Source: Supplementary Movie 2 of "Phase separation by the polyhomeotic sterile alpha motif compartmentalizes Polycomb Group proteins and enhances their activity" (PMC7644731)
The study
The authors mix purified proteins with DNA or chromatin in a test-tube system to ask what the sterile alpha motif (SAM) of Ph does to chromatin. They use Mini-Ph, a truncated Drosophila Ph made in E. coli that keeps the HD1, FCS zinc finger and SAM domains. Chromatin is a plasmid with 40 nucleosome-positioning sequences, assembled with recombinant Xenopus histones.

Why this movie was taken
It is part of the basic description of Mini-Ph mixed with chromatin; there are no cells. Greyscale shows Mini-Ph labelled with Alexa 647 (brighter means more labelled Mini-Ph); chromatin is not shown separately. Single panel, spinning-disk confocal, 100x oil objective, glass-bottom well. Sixteen frames; the printed clock, clipped at its left edge, appears to run from 00:00 to 05:00, probably min:s (about 20 s per frame if evenly spaced). Scale bar 5 µm.

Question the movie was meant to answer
How is Mini-Ph distributed in the mixture with chromatin, and do the shape, size, number or position of any labelled structures change over time?

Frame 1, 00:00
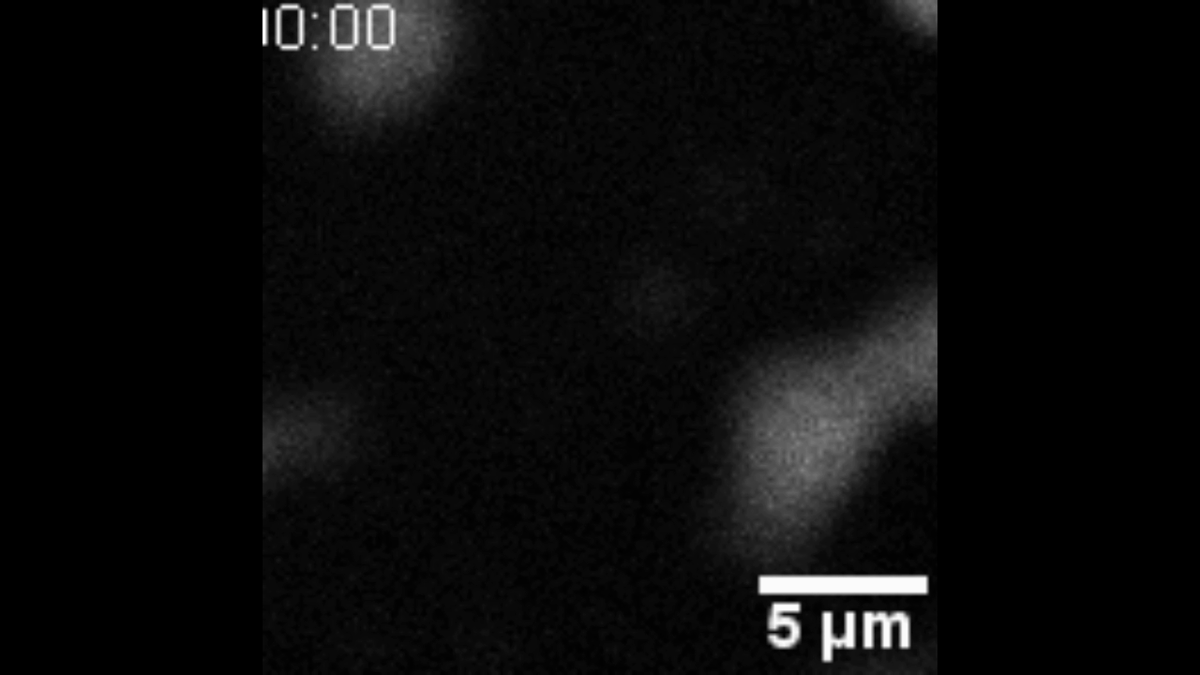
Mini-Ph has already gathered into a few separate bodies several micrometres across, leaving little labelled protein in the solution between them. Polyhomeotic is a subunit of PRC1, the Polycomb complex that helps keep developmental genes silent. Its SAM domain has two different binding faces, so SAMs can join head to tail into chains, while HD1 and the FCS zinc finger remain in Mini-Ph, and the FCS finger is known to bind nucleic acid. A plasmid carrying many nucleosomes offers many binding sites, so weak SAM–SAM contacts plus chromatin binding could crosslink the mixture into a dense phase. The experiment asks whether such a phase forms, and whether it behaves as a liquid that fuses and rounds up or as a fixed aggregate.

One body is rounded, but the largest is elongated, with a broad arm running out of the field. That shape could be two drops caught merging, a stalled contact or an irregular aggregate; one frame cannot decide. Soft edges and the much fainter bodies probably reflect material above or below the focal plane, so brightness is a poor guide to concentration here. Chromatin is presumably inside these bodies, but it is not shown. Relaxation of the arm would favour a liquid.

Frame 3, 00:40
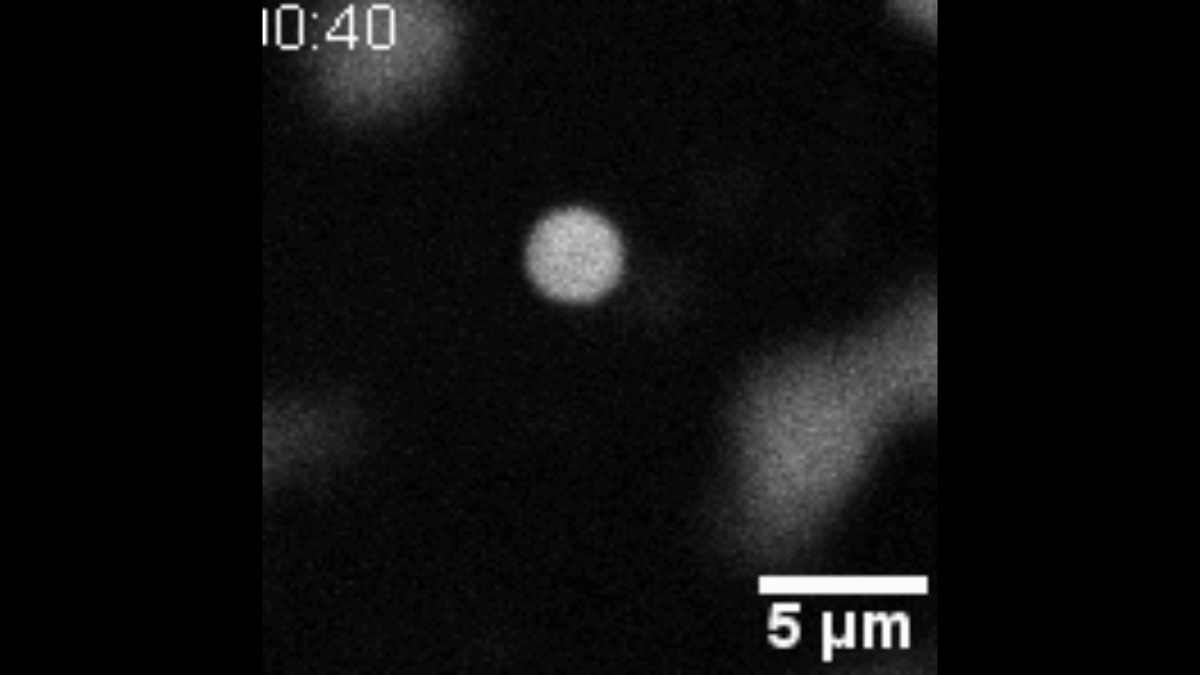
A fully rounded Mini-Ph body about 3 µm across has entered the imaged plane, and its shape is the best sign so far of a liquid-like condensate. It is absent at 00:20 and complete at 00:40. It probably settled or drifted in from another depth: a dense drop this size could plausibly sink several micrometres in 20 s, whereas condensing from the sparse solution that fast is unlikely. The faint patch beside it persists, so that patch did not turn into the drop.

Mini-Ph fills the sphere evenly up to a sharp border, as expected if surface tension rounds a continuous dense phase, although a sphere can also harden after forming. Its greater brightness probably reflects better focus rather than more protein.

The elongated body and its arm show no clear relaxation over 40 s. That could mean slow, viscous fusion, pinning to the glass or a gelled contact.

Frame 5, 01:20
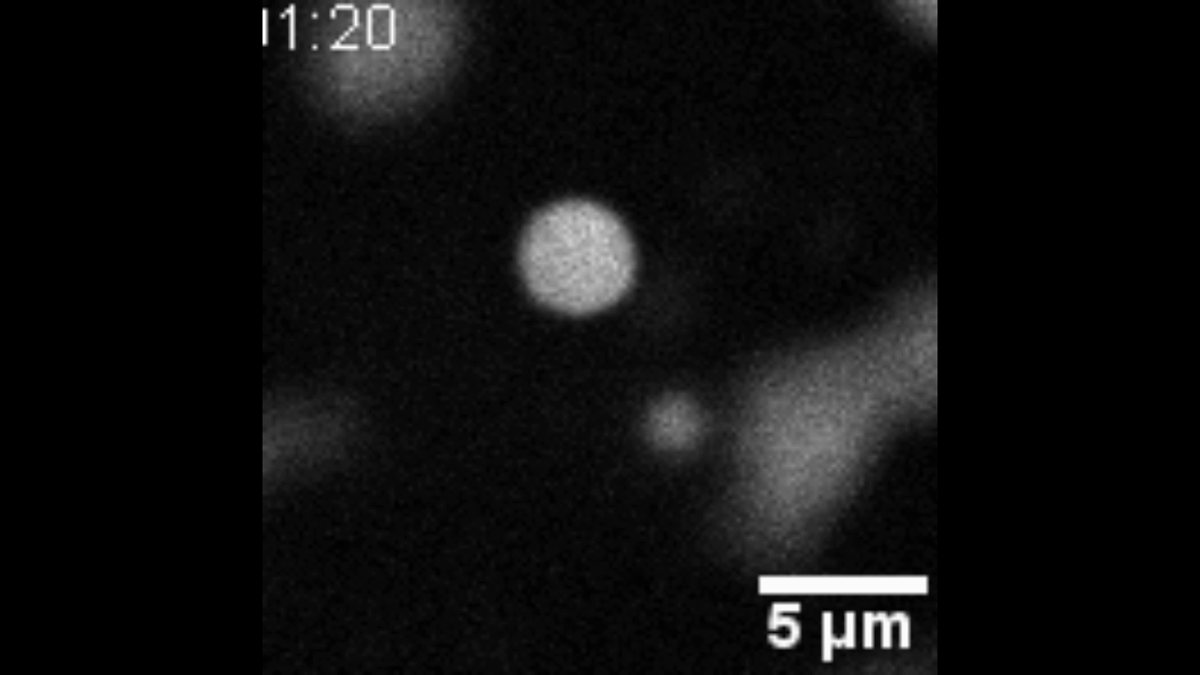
The rounded Mini-Ph drop has stayed where it arrived while its imaged cross-section widened from about 2.9 to 3.3 to 3.4 µm, most of the gain coming in the first 20 s. A drop this size suspended in water-like buffer should wander micrometres in 20 s, yet its centre moves by less than 0.1 µm in 40 s, so it is probably held on the glass. The slowing increase would then fit a liquid drop spreading as it wets the surface, or a drop sinking slightly so that a wider part of the sphere is imaged. Real growth is harder to support: a sphere would need about 70% more volume, and no drop is seen fusing with it.

A second Mini-Ph body, only about 1.6 µm across at half its peak brightness, dimmer and softer-edged, appears at 01:20 beside the elongated body. It probably also settled in and is caught partly out of focus, since no distinct neck links it to its neighbour and the dilute phase looks protein-poor. The elongated body still has not relaxed.

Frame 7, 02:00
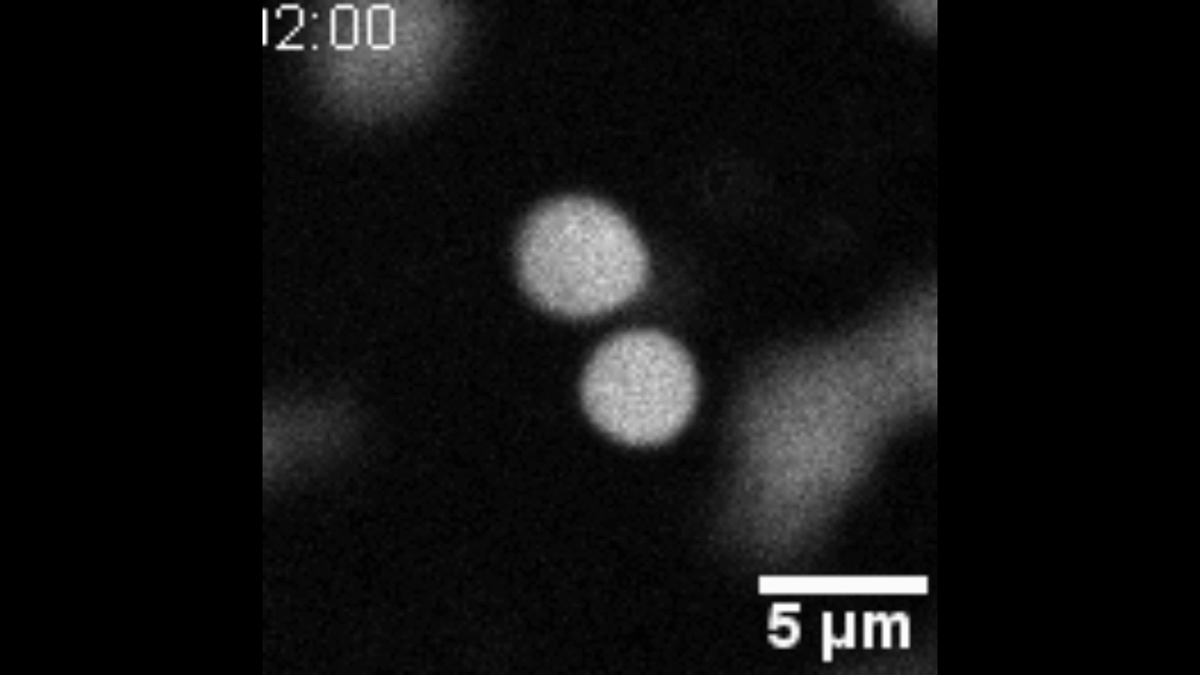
The second Mini-Ph body behaves like a drop settling through the focal plane. Assuming it is the same drop, its cross-section goes from about 1.6 to 3.2 µm by 01:40 while it moves about 1.5 µm, almost straight toward the first drop. It then stops and widens to 3.5 µm, repeating the first drop's sequence. The earlier small, dim disc was therefore probably the edge of a larger sphere; growth would need about eight times the volume in 20 s.

The first Mini-Ph drop has stopped being round, which is the first sign that a settled drop can deform. From 01:40 it bulges toward the faint patch, reaching about 4.0 µm on that side while its height barely changes. It may be wetting or starting to fuse with out-of-focus material there, or spreading unevenly on glass. The bulge is not aimed at the newcomer, and a dark gap still separates the two drops, so no fusion between them is visible. The elongated body remains unrelaxed.

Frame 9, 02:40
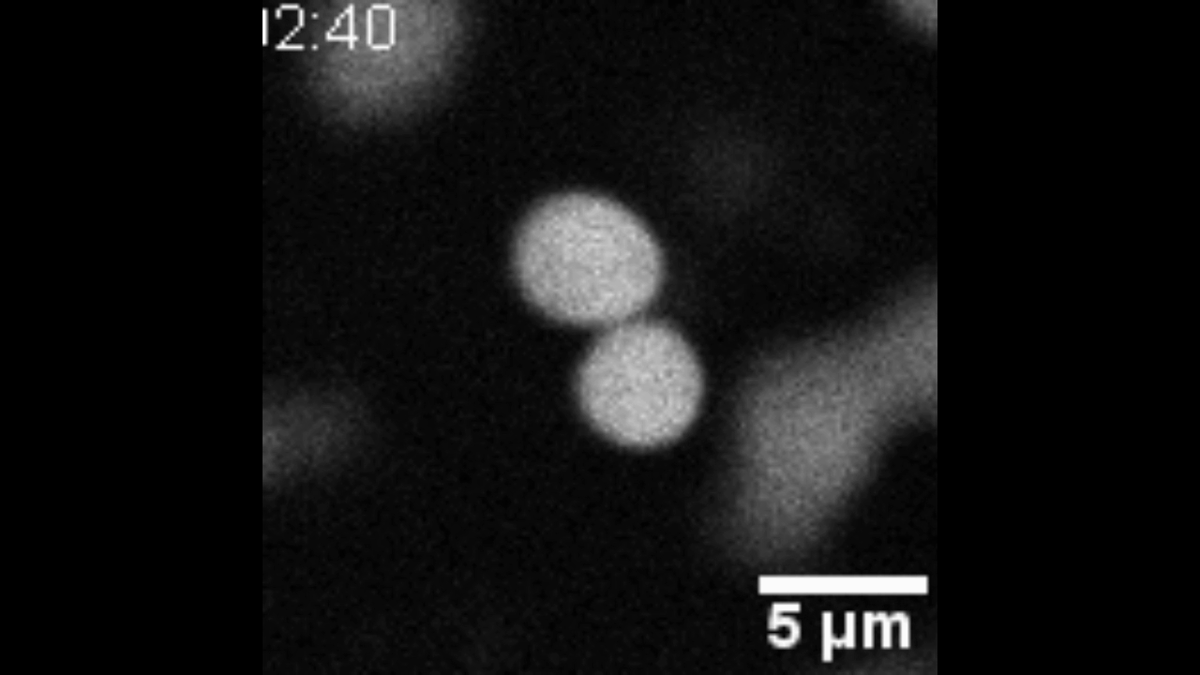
The two settled Mini-Ph drops have spread until their edges meet, so the setting for fusion is now in place. The dark gap narrows by 02:20 and is replaced by a dim junction at 02:40. Their centres close by only about 0.3 µm while the first drop widens from 4.0 to 4.6 µm and the second from 3.5 to about 3.8 µm. Wetting of the glass would explain this, and Mini-Ph–chromatin drops are reported to wet glass readily [PMC10821450]; sinking through the focal plane or real growth remains possible. The out-of-focus bodies have brightened since the start, the elongated one by about 15%, while the in-focus drops have not, so slow focus drift may also contribute.

The first drop's lopsided bulge has smoothed into a rounded oval, as expected if surface tension acts on a deformable dense phase. The second now extends slightly toward its neighbour. Still, no bright, widening neck has formed, and optical blur could bridge a submicrometre gap, so this shows apparent contact, not yet coalescence.

The elongated body remains unrelaxed in outline. A faint haze strengthens beyond the first drop, possibly another drop out of focus.

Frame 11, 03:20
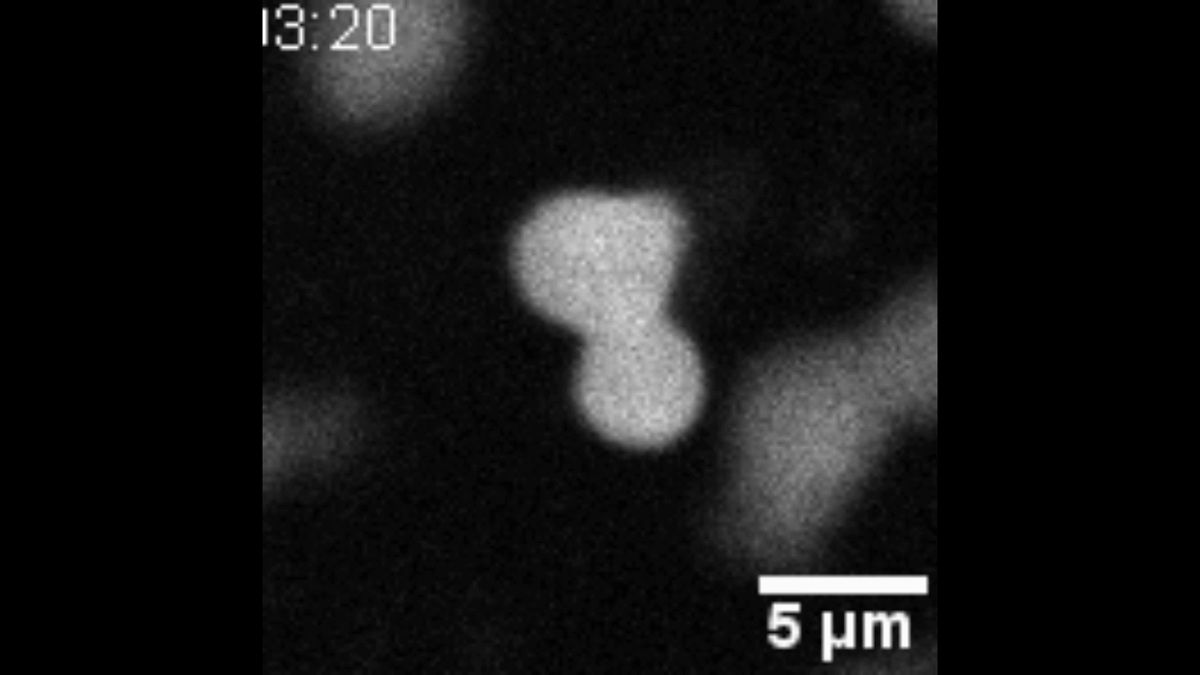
The two touching Mini-Ph drops now coalesce, the clearest sign so far that the condensed phase can flow. A neck about 2.1 µm wide joins them by 03:00 and widens to about 2.6 µm by 03:20, filled as evenly with Mini-Ph as the drops, so blur no longer explains the junction. Surface tension probably drives material into the concave neck while SAM–SAM and chromatin contacts break and re-form. The outer ends barely move, so the pair has not yet shortened: viscous flow or attachment to the glass may be slowing it.

A third drop probably joins too. The haze beyond the first drop brightens and shifts toward it at 03:00; by 03:20 it has almost vanished and an in-focus lobe extends from that side with no dark seam. This supports the haze having been a sinking drop, although its descent was not resolved.

The elongated body remains unrelaxed. Whether chromatin mixes across these joins cannot be seen; in related experiments fused Mini-Ph condensates mixed their chromatin only slowly [PMC10821450].

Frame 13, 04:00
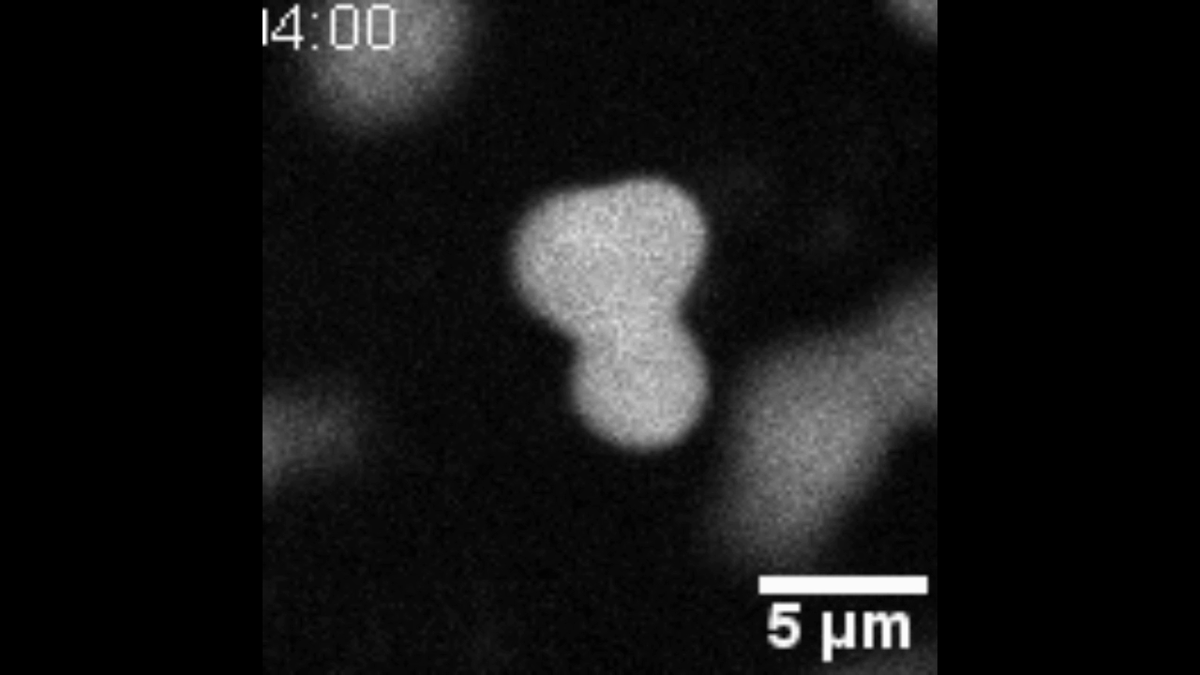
The three-drop Mini-Ph condensate keeps coalescing, but slowly, as expected of a viscous liquid, perhaps one held on the glass. The neck between the first two drops widens from about 2.6 to 3.1 µm, so it now spans nearly four-fifths of the lower drop's width. Surface tension is probably still filling the concave sides as SAM–SAM and chromatin contacts rearrange.

The third lobe looks increasingly like a merging drop. It sharpens and extends about 0.4 µm farther by 03:40, then less than 0.2 µm more, while the groove between it and the first drop flattens into a shallow shoulder. Its extension probably reflects sinking or wetting, since fusion alone should pull it inward; the flattening groove fits fusion. Mini-Ph is even across both joins, though similarly labelled drops would look that way without mixing.

The fused body has not shortened toward a sphere: its far ends stay put, fitting high viscosity or surface pinning. The elongated body keeps its arm but has not stood still: since the start it has become about a fifth brighter and somewhat broader, as have the other blurred bodies. The imaged plane may be creeping toward them, or they may be spreading or gaining material. Liquid behaviour is therefore clear only for the newly settled drops.

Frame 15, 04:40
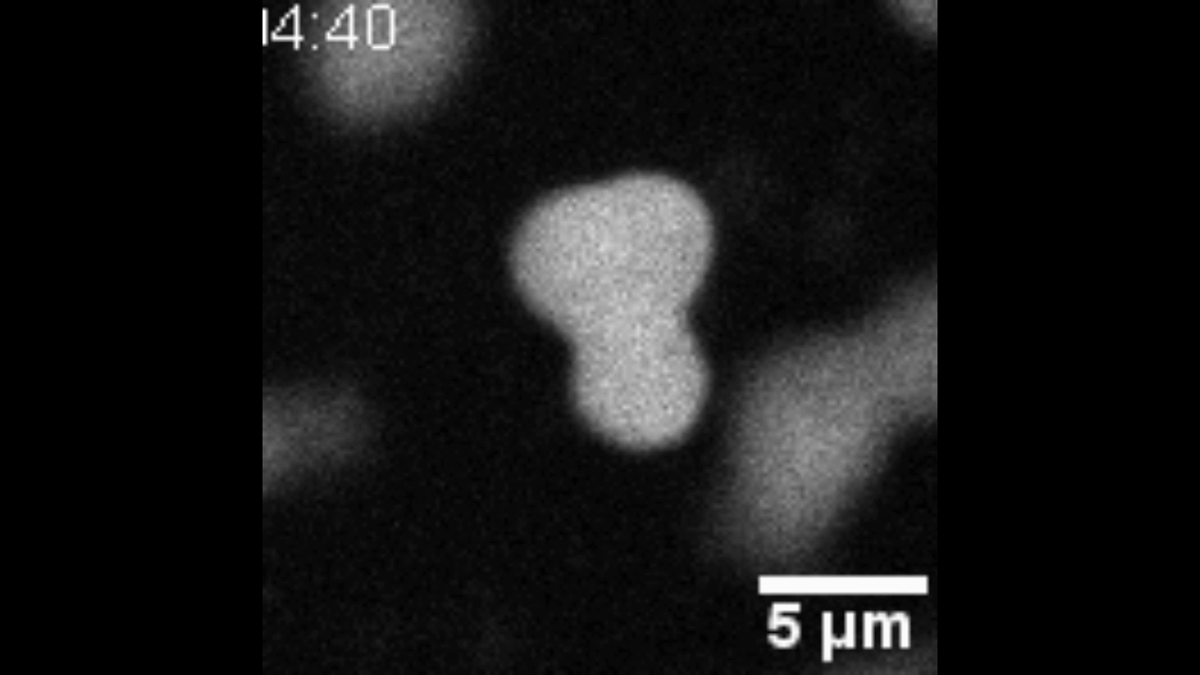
The Mini-Ph condensate is still filling in its neck, more slowly than before: the join between the first two drops widens from about 3.1 to 3.4 µm, after gaining about 0.5 µm in the previous 40 s. Surface tension pulls hardest where the outline is most sharply concave, so its drive should fade as the neck broadens. Micrometre drops of a water-like liquid would merge in well under a second; taking minutes points to a very viscous phase, probably with crosslinks that continually break and re-form, or to drag from the glass.

The far end of the lower drop stays put, while the third lobe edges outward by about 0.2 µm, and the shallow shoulder beside it persists. The condensate therefore still has not shortened. Slight spreading on the glass or sinking could offset retraction; pinning or partial hardening also remains possible. The elongated body keeps its shape, and its slow brightening continues.

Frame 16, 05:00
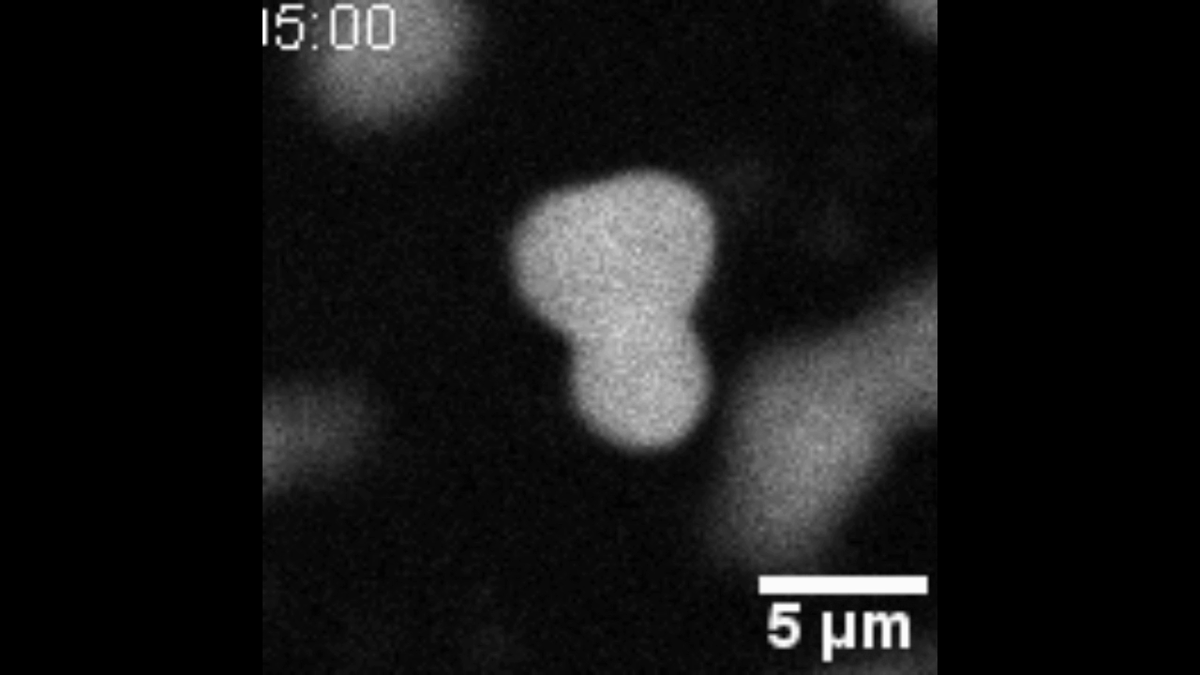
The Mini-Ph condensate has almost stopped changing shape in this last interval. The neck between the first two drops gains at most about 0.1 µm, close to what can be resolved, and stays near 3.5–3.6 µm, while the notch on the side facing the elongated body looks slightly smoother. The far ends and the third lobe hold their places, so the body remains about 8 µm long.

Across the movie, drops arrived, probably by settling, then touched and joined, and their neck widened by about two-thirds in two minutes, from 2.1 µm at 03:00. That supports a dense phase able to flow, in line with reports that Mini-Ph–chromatin condensates fuse and wet glass [PMC10821450], although sinking or slow focus drift could account for part of the widening. Rounding is unfinished: high viscosity, attachment to the glass or progressive crosslinking could each stall it, and this movie cannot separate them. The unrelaxed elongated body may be an older merger stalled in the same way, but that is a guess. Exchange of Mini-Ph and mixing of chromatin remain untested here; photobleaching recovery and labelled chromatin would address them.

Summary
Mini-Ph concentrates into micrometre-sized bodies that can join and change shape, while the surrounding solution stays protein-poor. SAM–SAM contacts and binding to many-nucleosome plasmids probably crosslink this dense phase, though chromatin is not shown; related work reports that the SAM is needed but its full polymerization is not strictly required [PMC9680516]. Bodies are already present at 00:00. A round drop appears in the imaged plane by 00:40 and a second at 01:20, too suddenly to have condensed in place; both probably settled from the solution. The second shifts toward the first by 01:40. As both widen, by wetting the glass or sinking through the focal plane, their edges meet at 02:40. A Mini-Ph-filled neck about 2.1 µm wide joins them by 03:00, and a third lobe, probably another settling drop, is joined by 03:20. The neck reaches about 3.5–3.6 µm by 05:00, presumably pulled open by surface tension, but the body remains lobed and about 8 µm long. The older elongated body never visibly relaxes, although it and the other blurred bodies slowly brighten and broaden.

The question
The movie answers this partly. Mini-Ph is concentrated in discrete bodies, with little signal between them (00:00 onward), and evenly fills the in-focus drops. Their shape changes from round (01:20) to touching (02:40) to joined and lobed (04:00, 05:00). Visible drop number rises through arrival and falls through fusion. Drop positions change mainly before or during settling; afterwards they barely move. Apparent size also rises, but one focal plane cannot separate spreading, sinking, focus drift and growth. Each drop widens fastest just after its own arrival, so drift common to the field is not the whole explanation. Fusion supports a slowly flowing, liquid-like phase, as reported elsewhere for Mini-Ph with chromatin [PMC10821450], but rounding is incomplete. The movie does not show initial condensation, Mini-Ph exchange, chromatin content or whether chromatin is required; the companion movie of Mini-Ph with DNA shows similar drops, so nucleosomes are probably not essential.

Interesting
1. Fusion takes minutes and nearly stalls before rounding. The phase may be very viscous, gelling, or pinned to glass. I am confident of the slowness, not the cause. Joined drops in the companion DNA movie are also still elongated after more than three minutes, so slowness need not come from nucleosomes. Test suspended-drop fusion with optical tweezers, compare passivated glass, and use SAM-interface mutants; photobleaching would measure exchange.

2. Three drops arrive within micrometres of one another, the second moving about 1.5 µm toward the first. They might have fallen as a loose cluster, followed a flow, or been captured by out-of-focus Mini-Ph, such as the faint patch near the landing site. A companion chromatin movie also shows three drops landing side by side, but movies picked to show fusion would favour such cases, so chance is quite possible. Fast z-stacks with landing-site statistics would test this.

3. The elongated body keeps its arm for five minutes while newcomers merge, yet its peak brightens by about a quarter and it broadens, along with the other blurred bodies, while in-focus drops do not brighten. Slow focus drift is the simplest reading; continued spreading or uptake is possible. It may be an older, hardened condensate or a merger held by the glass; this is a guess, since it is out of focus. Photobleaching and fusion assays at defined ages, with z-stacks and labelled chromatin, could distinguish ageing, pinning and different composition.

